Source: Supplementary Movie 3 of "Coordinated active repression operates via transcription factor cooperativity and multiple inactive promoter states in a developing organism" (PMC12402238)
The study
The authors use live imaging and mathematical modelling in early Drosophila embryos to ask how the repressor protein Snail (Sna) changes transcription of its target genes, including its own gene.

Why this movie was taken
To follow endogenous Sna protein. The sna gene was edited to add a LlamaTag, a nanobody that binds GFP. Free GFP is supplied by the mother (bcd>GFP); once tagged Sna is made, it binds GFP and carries it into the nucleus, so green signal in nuclei reports Sna. Red is the histone marker His2A-RFP, marking nuclei and chromosomes. Embryos carry one snaLlama allele and are otherwise untreated. One panel; the imaging window covers presumptive mesoderm and neighbouring neurogenic ectoderm. Confocal stacks of 18 planes, 1 µm apart, were taken every 42 s (probably shown as projections). The film starts at mitosis; labels read Nc 13, later Nc 14 (nuclear cycles). The printed clock runs from 00:48 to 16:03 (unit not given); this does not match 94 frames at 42 s, and it may restart, so elapsed time is uncertain. No scale bar is visible in the frames supplied.

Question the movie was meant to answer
When and where does Sna protein appear in nuclei, and how does its level change over time?

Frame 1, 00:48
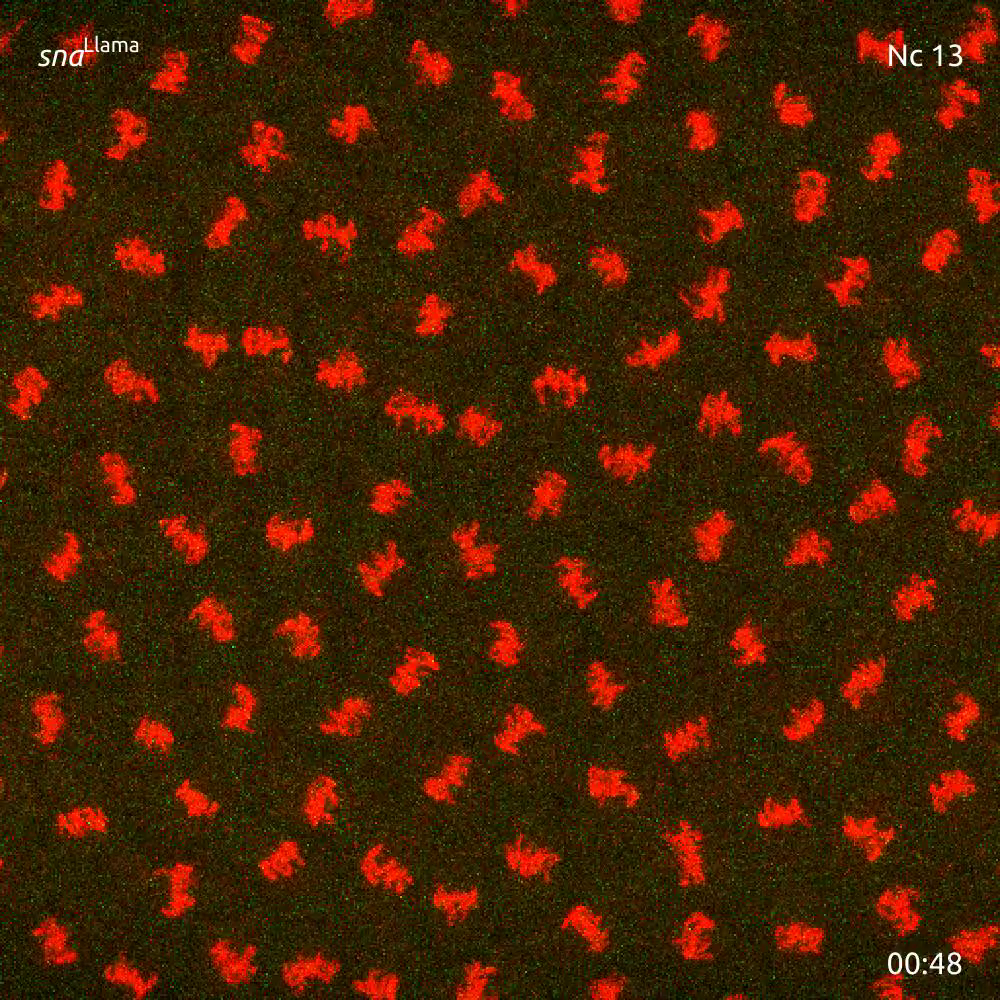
The early fly embryo is a syncytium: its nuclei share one cytoplasm beneath the surface and divide almost in step, with no complete membranes between them until cellularization in cycle 14. From other work, a ventral gradient of nuclear Dorsal, together with Twist, switches on *sna* in the presumptive mesoderm. Sna then represses neurogenic genes there, leaving them active in the adjoining ectoderm, and it also acts on its own gene. Here the LlamaTag lets newly made Sna capture maternal GFP already present in the cytoplasm and carry it into nuclei, so the readout avoids the slow maturation of a freshly made fluorophore. The experiment asks when Sna accumulates, in which nuclei, and how its level changes.

At this moment the nuclei are in mitosis, probably the division that opens cycle 13. His2A-RFP marks compact chromosome masses with protruding arms and no clearly separated sister sets, which fits prometaphase to metaphase across the whole field. GFP is only a faint, diffuse haze, with no enrichment at chromosomes and no visible mesoderm boundary. That fits little or no tagged Sna, but the test is weak: with nuclear envelopes at least partly broken down and transcription normally halted in mitosis, any Sna present could disperse. Interphase nuclei will be more informative.

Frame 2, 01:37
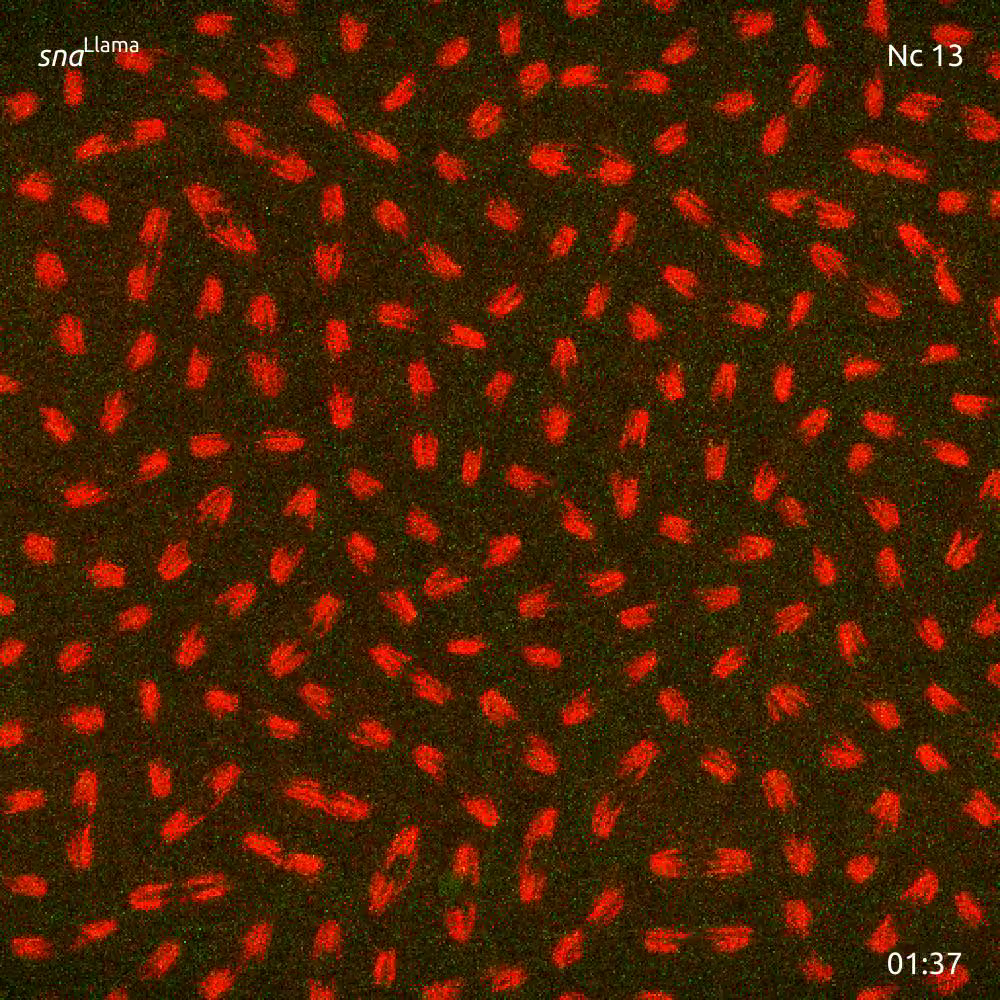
The nuclei have passed from metaphase into anaphase and sister chromatids are moving apart. His2A-RFP now marks roughly twice as many compact chromatin masses, many in matched pairs with arms trailing back toward the sister, as expected when kinetochores lead toward the spindle poles. From other work, APC/C triggers this step by releasing separase to cut cohesin while cyclin B is degraded. If the clock reads minutes and seconds, the transition took under 49 s, which suits these fast divisions.

Synchrony is close but not perfect: pairs in the middle of the field are mostly fully parted, while several toward two opposite margins are still bridged by stretched arms. This could be a mitotic wave, although on a curved embryo the margins may be captured at a different moment within each stack.

GFP remains a diffuse haze, neither on chromatin nor patterned, so Sna is still undetected. The useful test comes once daughter nuclei re-form envelopes and resume import.

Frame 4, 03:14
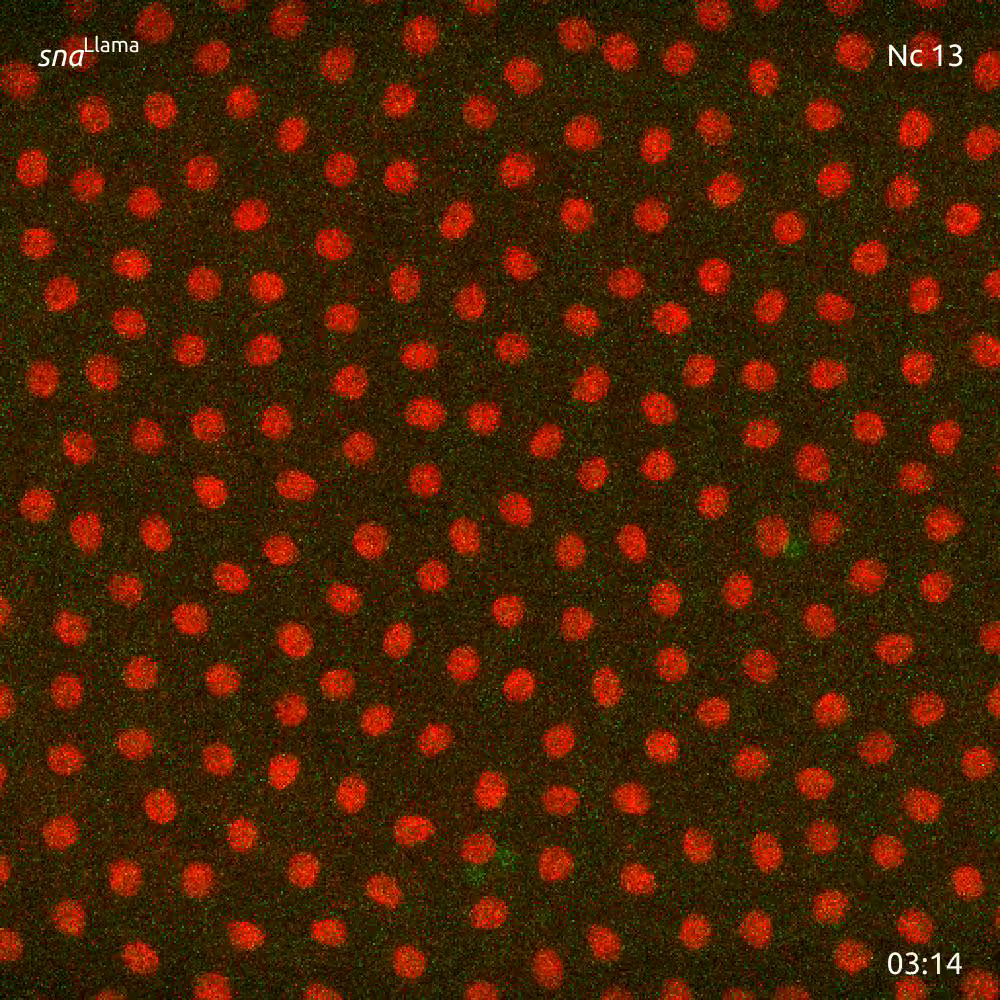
The embryo has finished mitosis and its nuclei are entering cycle 13 interphase. By 02:25 every sister chromatin set had drawn its trailing arms into a compact, separate mass, so the nuclei still bridged in anaphase had caught up within one frame. By 03:14 these masses have swollen into larger, rounder nuclei, and His2A-RFP is dimmer and smoother as the same chromatin spreads through more volume. Nuclear envelopes are not labelled here, but from other work they re-form in telophase, and import then drives this swelling as mitotic phosphorylation is reversed.

Sna is at the edge of detection. Nuclear GFP equals the cytoplasmic haze at 02:25, but by 03:14 it exceeds it slightly, by several times more on one side of the field than on the other. Free GFP, small enough to diffuse through nuclear pores, should enter all nuclei alike, so the graded part is probably tagged Sna. It comes so soon after telophase that it probably owes little to cycle 13 transcription. A few faint GFP patches lie beside nuclei and are probably aggregates or autofluorescent material.

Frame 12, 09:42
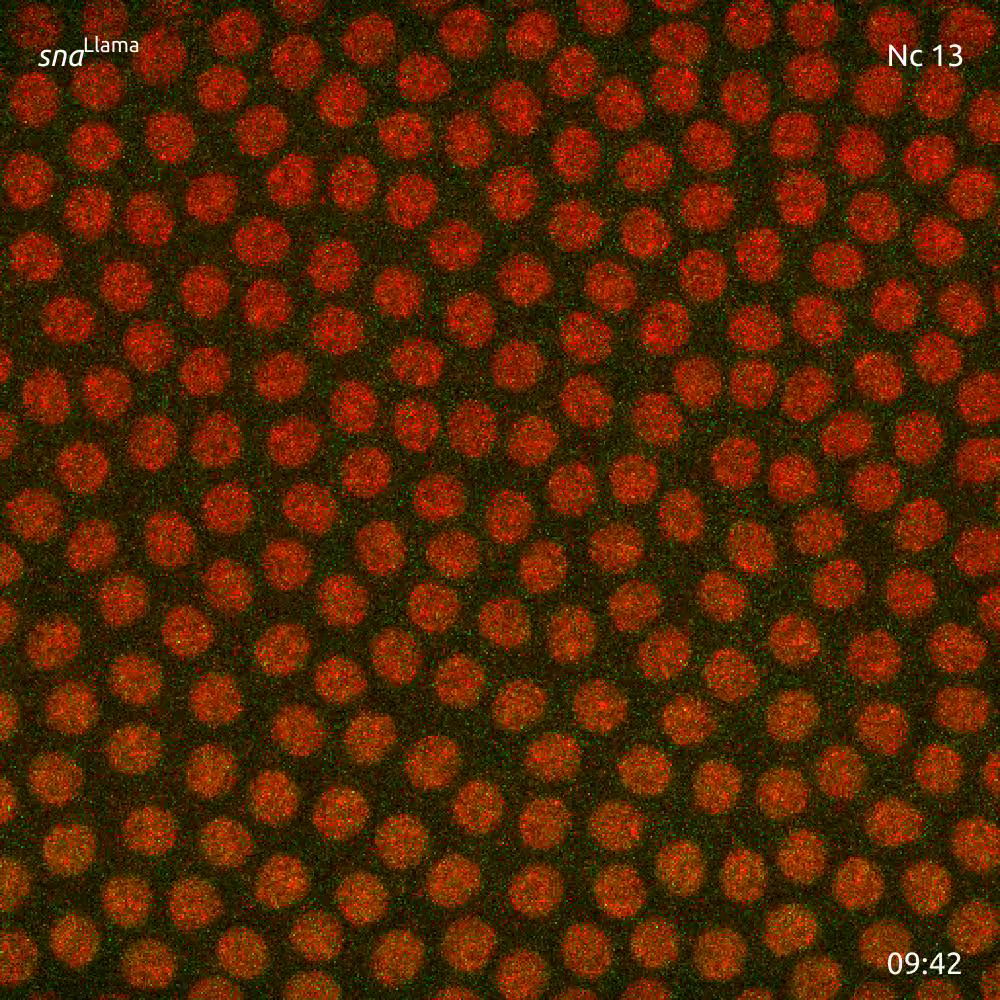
Sna protein is now clearly present, in one part of the field. GFP stands out in nuclei on one side by 04:02 and climbs to about 06:28, while nuclei on the opposite side keep little more than the His2A-RFP signal. The Sna-positive side is probably presumptive mesoderm and the other neurogenic ectoderm. The change between them is graded, with no sharp border yet. The cytoplasmic GFP haze shows no matching gradient, which favours local Sna-driven import over uneven focus or illumination.

After 06:28 nuclear GFP changes little to 09:42. In the study's *sna*-MS2 movie, another embryo, transcription foci are first detected about 3 min after telophase; here GFP is clear within 2 min. The first Sna is therefore probably made from mRNA left from cycle 12. Re-imported cycle 12 protein may add to it, but the mitotic cytoplasm carried almost no graded GFP haze that would mark a large released pool.

Nuclei everywhere widen about 1.5-fold, fastest before 05:39, as import continues and chromatin decondenses. Growth therefore does not depend on Sna, and the GFP difference is not simply a matter of nuclear size.

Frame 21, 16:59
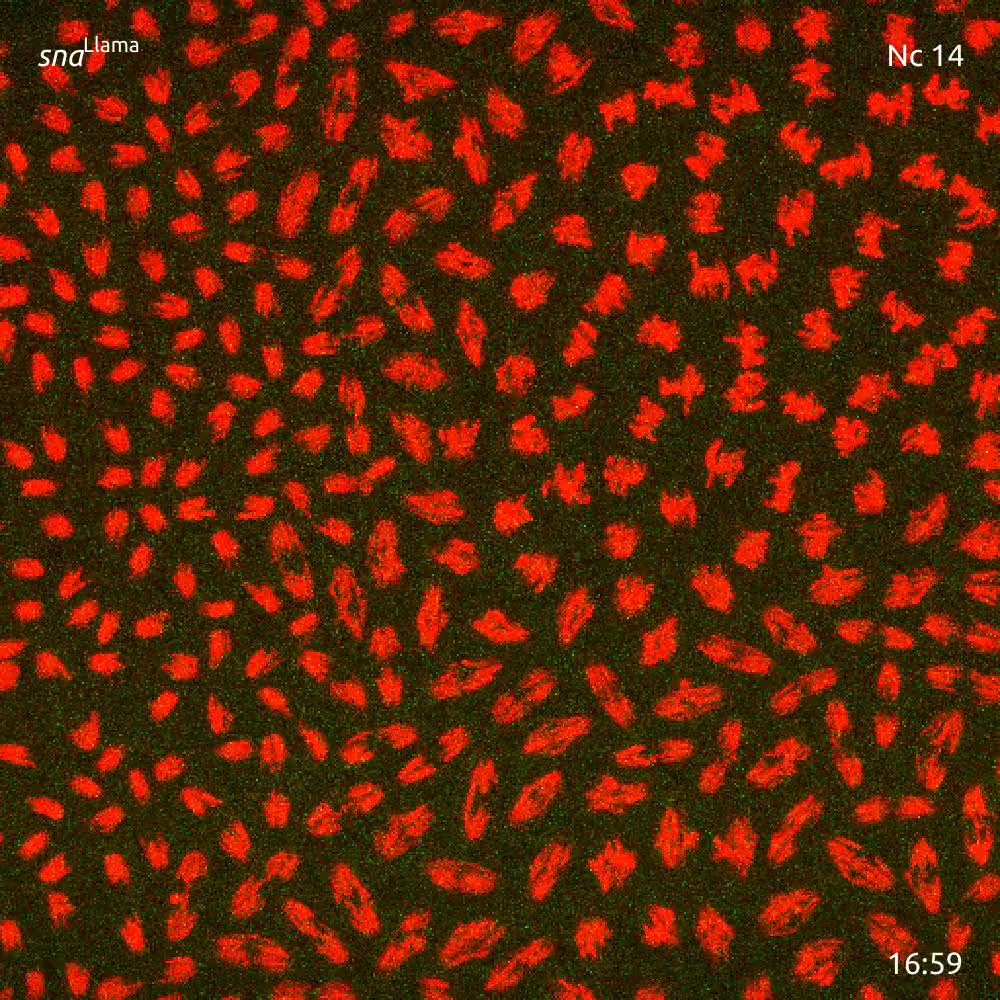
The embryo finishes cycle 13 and enters the mitosis that opens cycle 14, spilling Sna from its nuclei into the shared cytoplasm. Until about 12:56 GFP strengthens by roughly a quarter in presumptive mesoderm nuclei, still graded, so Sna was accumulating until shortly before division.

His2A-RFP shows chromosomes condensing by 13:45, and by 15:22 nuclear GFP has gone almost everywhere. The loss follows each nucleus's mitotic stage: at 14:33 nuclei still in prophase on the Sna side keep some GFP, while more advanced neighbours have lost it. As nuclei empty, the cytoplasmic haze, flat through interphase, brightens on the Sna side alone and keeps its gradient to 16:59. Sna–GFP is therefore leaving through permeabilized envelopes without staying strongly bound to chromosomes, and it remains near the nuclei that held it. The haze gained seems large enough to hold most of the lost signal, so degradation need not explain much.

Division sweeps across the field, roughly along the Sna border rather than across it. The flank that condensed first is now in late anaphase, while the opposite corner remains near metaphase. That matching order supports a real mitotic wave, probably spread by coupled Cdk1 activity, as known from other work, and not set by the Sna gradient.

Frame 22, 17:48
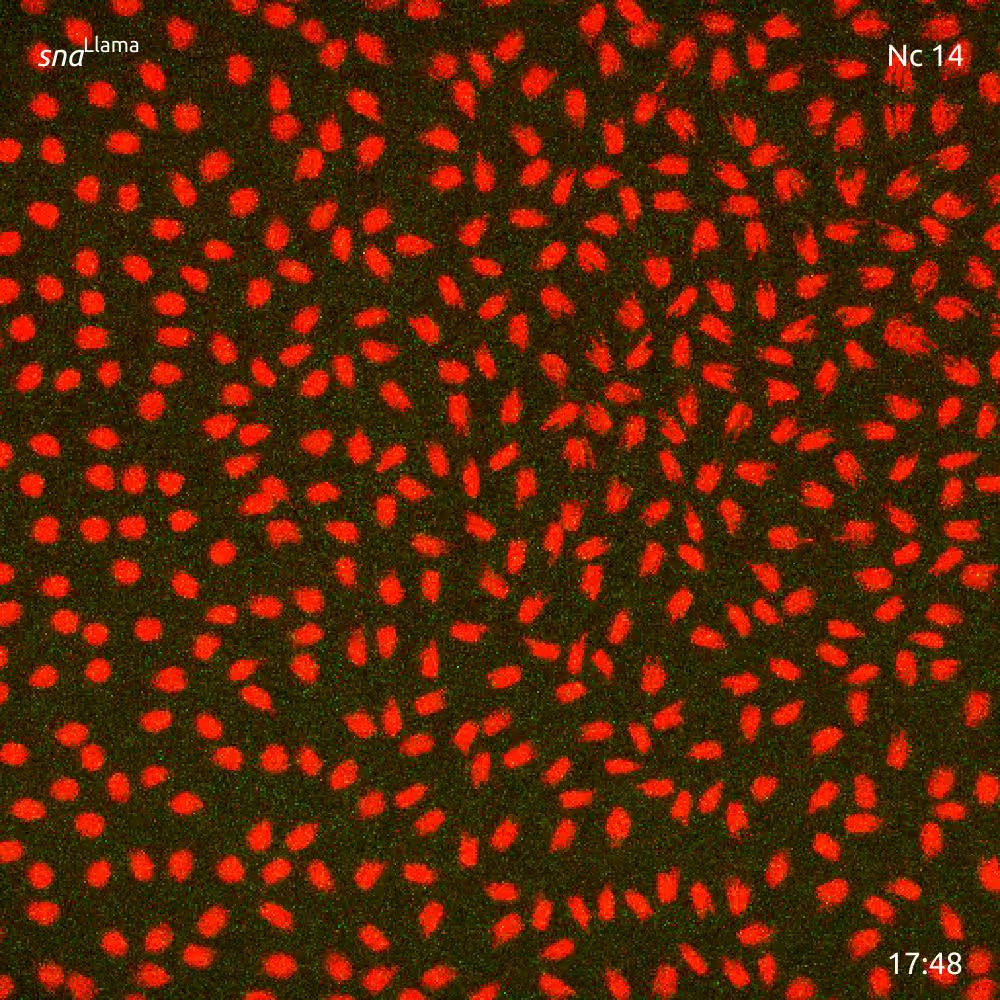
The embryo has now carried nearly all its nuclei through anaphase, roughly doubling the number of chromatin sets in the shared cytoplasm. The corner that lagged in metaphase has caught up: His2A-RFP there marks separated sister sets with trailing arms, and only a few pairs still look stretched or unresolved. On the leading flank the sets have drawn in their arms and rounded, as in telophase. The lagging nuclei now resemble the flank one frame ago, so the wave's delay across the field is only about one frame. Once APC/C is activated locally, the switch-like loss of cohesin would explain such abrupt separation.

Sna has not returned to nuclei, even to the rounded sets, whose envelopes are probably only beginning to re-form. It has not spread evenly either: the GFP haze stays brighter in the cytoplasm of the presumptive mesoderm and fades toward the ectoderm. Dispersal over these few minutes is therefore limited, perhaps because Sna–GFP diffuses slowly among yolk, spindles and membrane furrows or binds cytoplasmic partners. With so small a delay, the wave alone should not create a lasting difference in Sna during cycle 14, whose interphase is known to be much longer.

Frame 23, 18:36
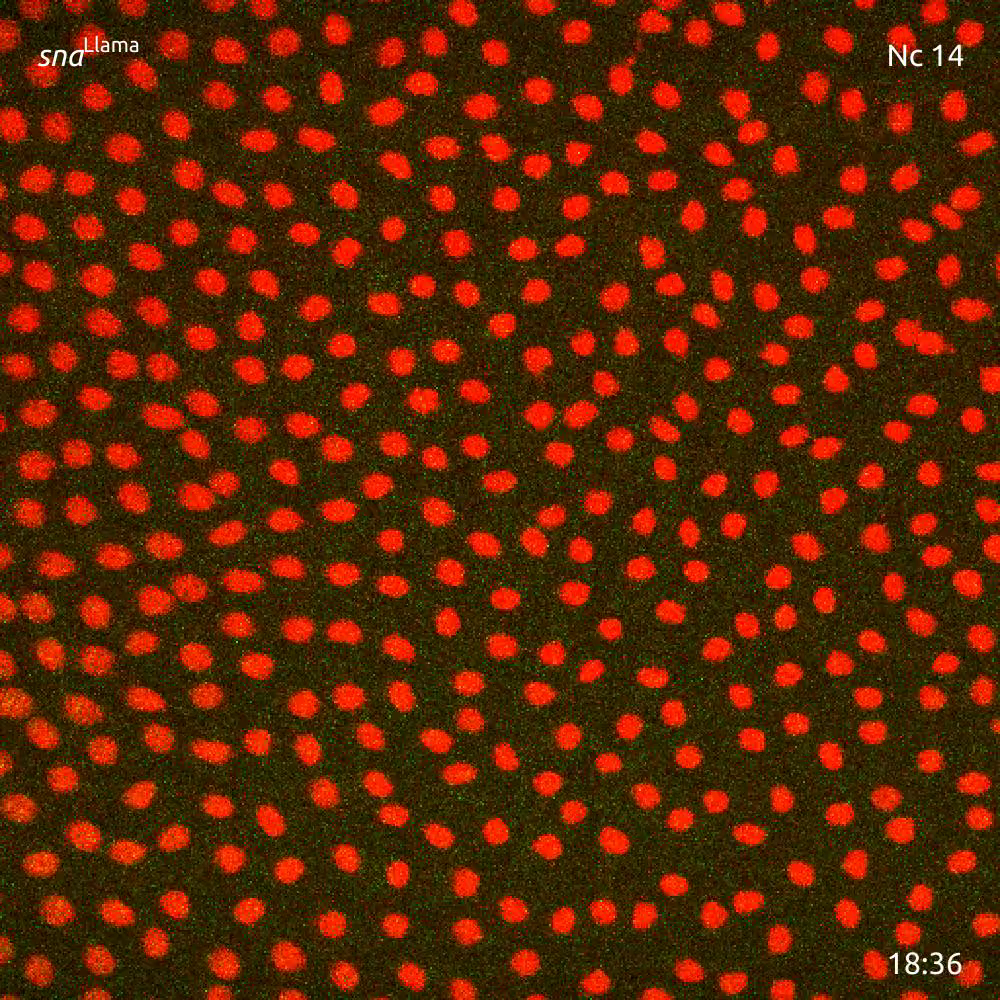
The embryo is leaving mitosis, and its nuclei are beginning cycle 14 interphase with the wave's head start still visible. Every sister set has now drawn in its arms. On the leading flank, His2A-RFP marks larger, dimmer nuclei, as expected if envelopes have closed and import is swelling them; on the lagging side, chromatin is still compact and bright as in telophase. One pair there still seems joined by a faint chromatin thread.

GFP is also starting to reappear in nuclei, weakly, as grain over the leading flank and most clearly toward one corner of it. Nuclei elsewhere on that flank are about as swollen but show less GFP, so mitotic timing and dimmer histone signal probably do not explain it all. Within one frame of telophase, there is little time for new transcription and translation. This is therefore probably Sna made in cycle 13, dispersed during division and now re-imported, although free GFP entry may contribute.

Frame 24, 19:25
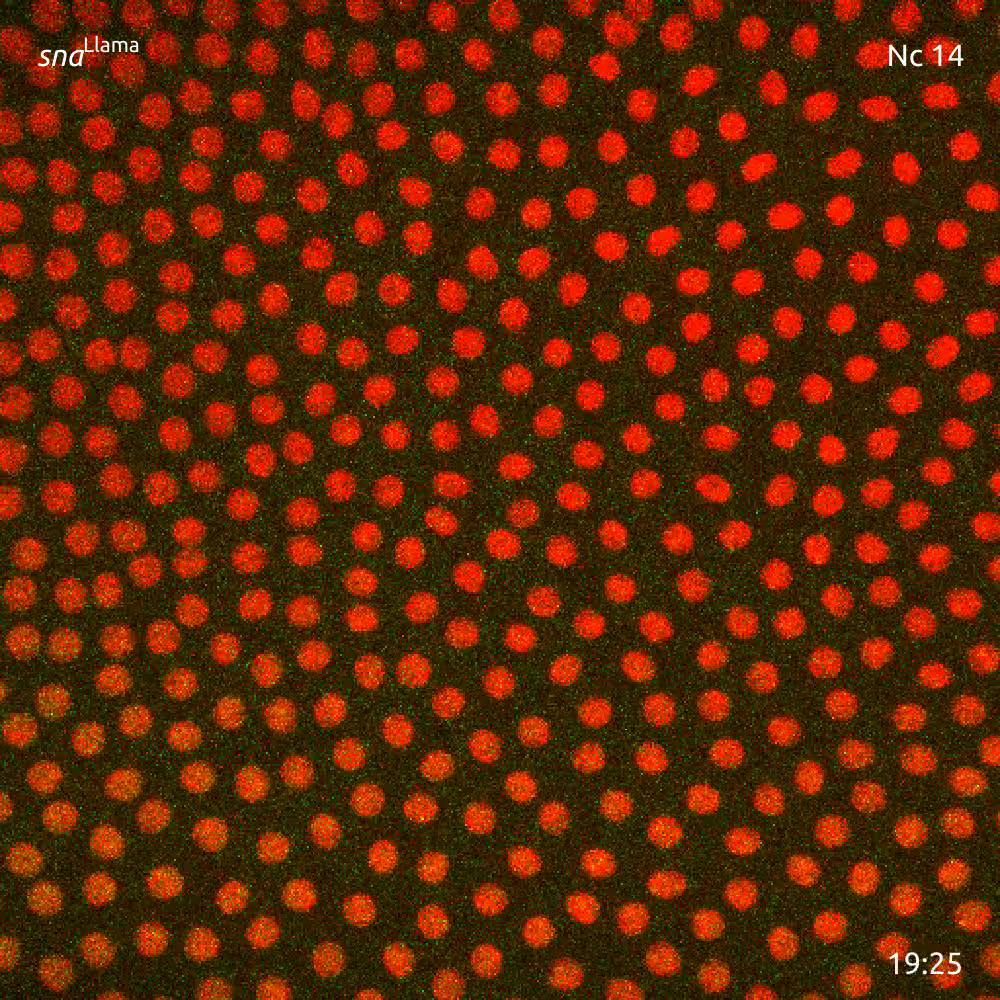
The embryo is refilling its new cycle 14 nuclei with Sna, and the domain it marked in cycle 13 is reappearing. One frame ago, GFP was clearest only where the leading mitotic flank met the Sna side. It now reaches nuclei along the whole presumptive mesoderm side, including later-dividing ones that were still compact, and fades gradually toward the probable ectoderm.

The equally early nuclei at the other end of the leading flank are rounded and swollen, with dimmer His2A-RFP, yet show little GFP. Import competence therefore affects when Sna returns, but not which nuclei receive it. This weakens free GFP entry as the main explanation, since that should fill any nucleus with a working envelope.

As nuclei fill, the cytoplasmic haze on the mesoderm side drains by about half of its mitotic excess. That exchange is what re-import of Sna spilled from cycle 13 nuclei predicts, and because the haze kept its gradient, the domain returns in place. Nuclear GFP already matches its level before division, although some may be translated from surviving mRNA; in the study's *sna*-MS2 movie, another embryo, foci return only about 3 min after telophase. The border is still not sharp.

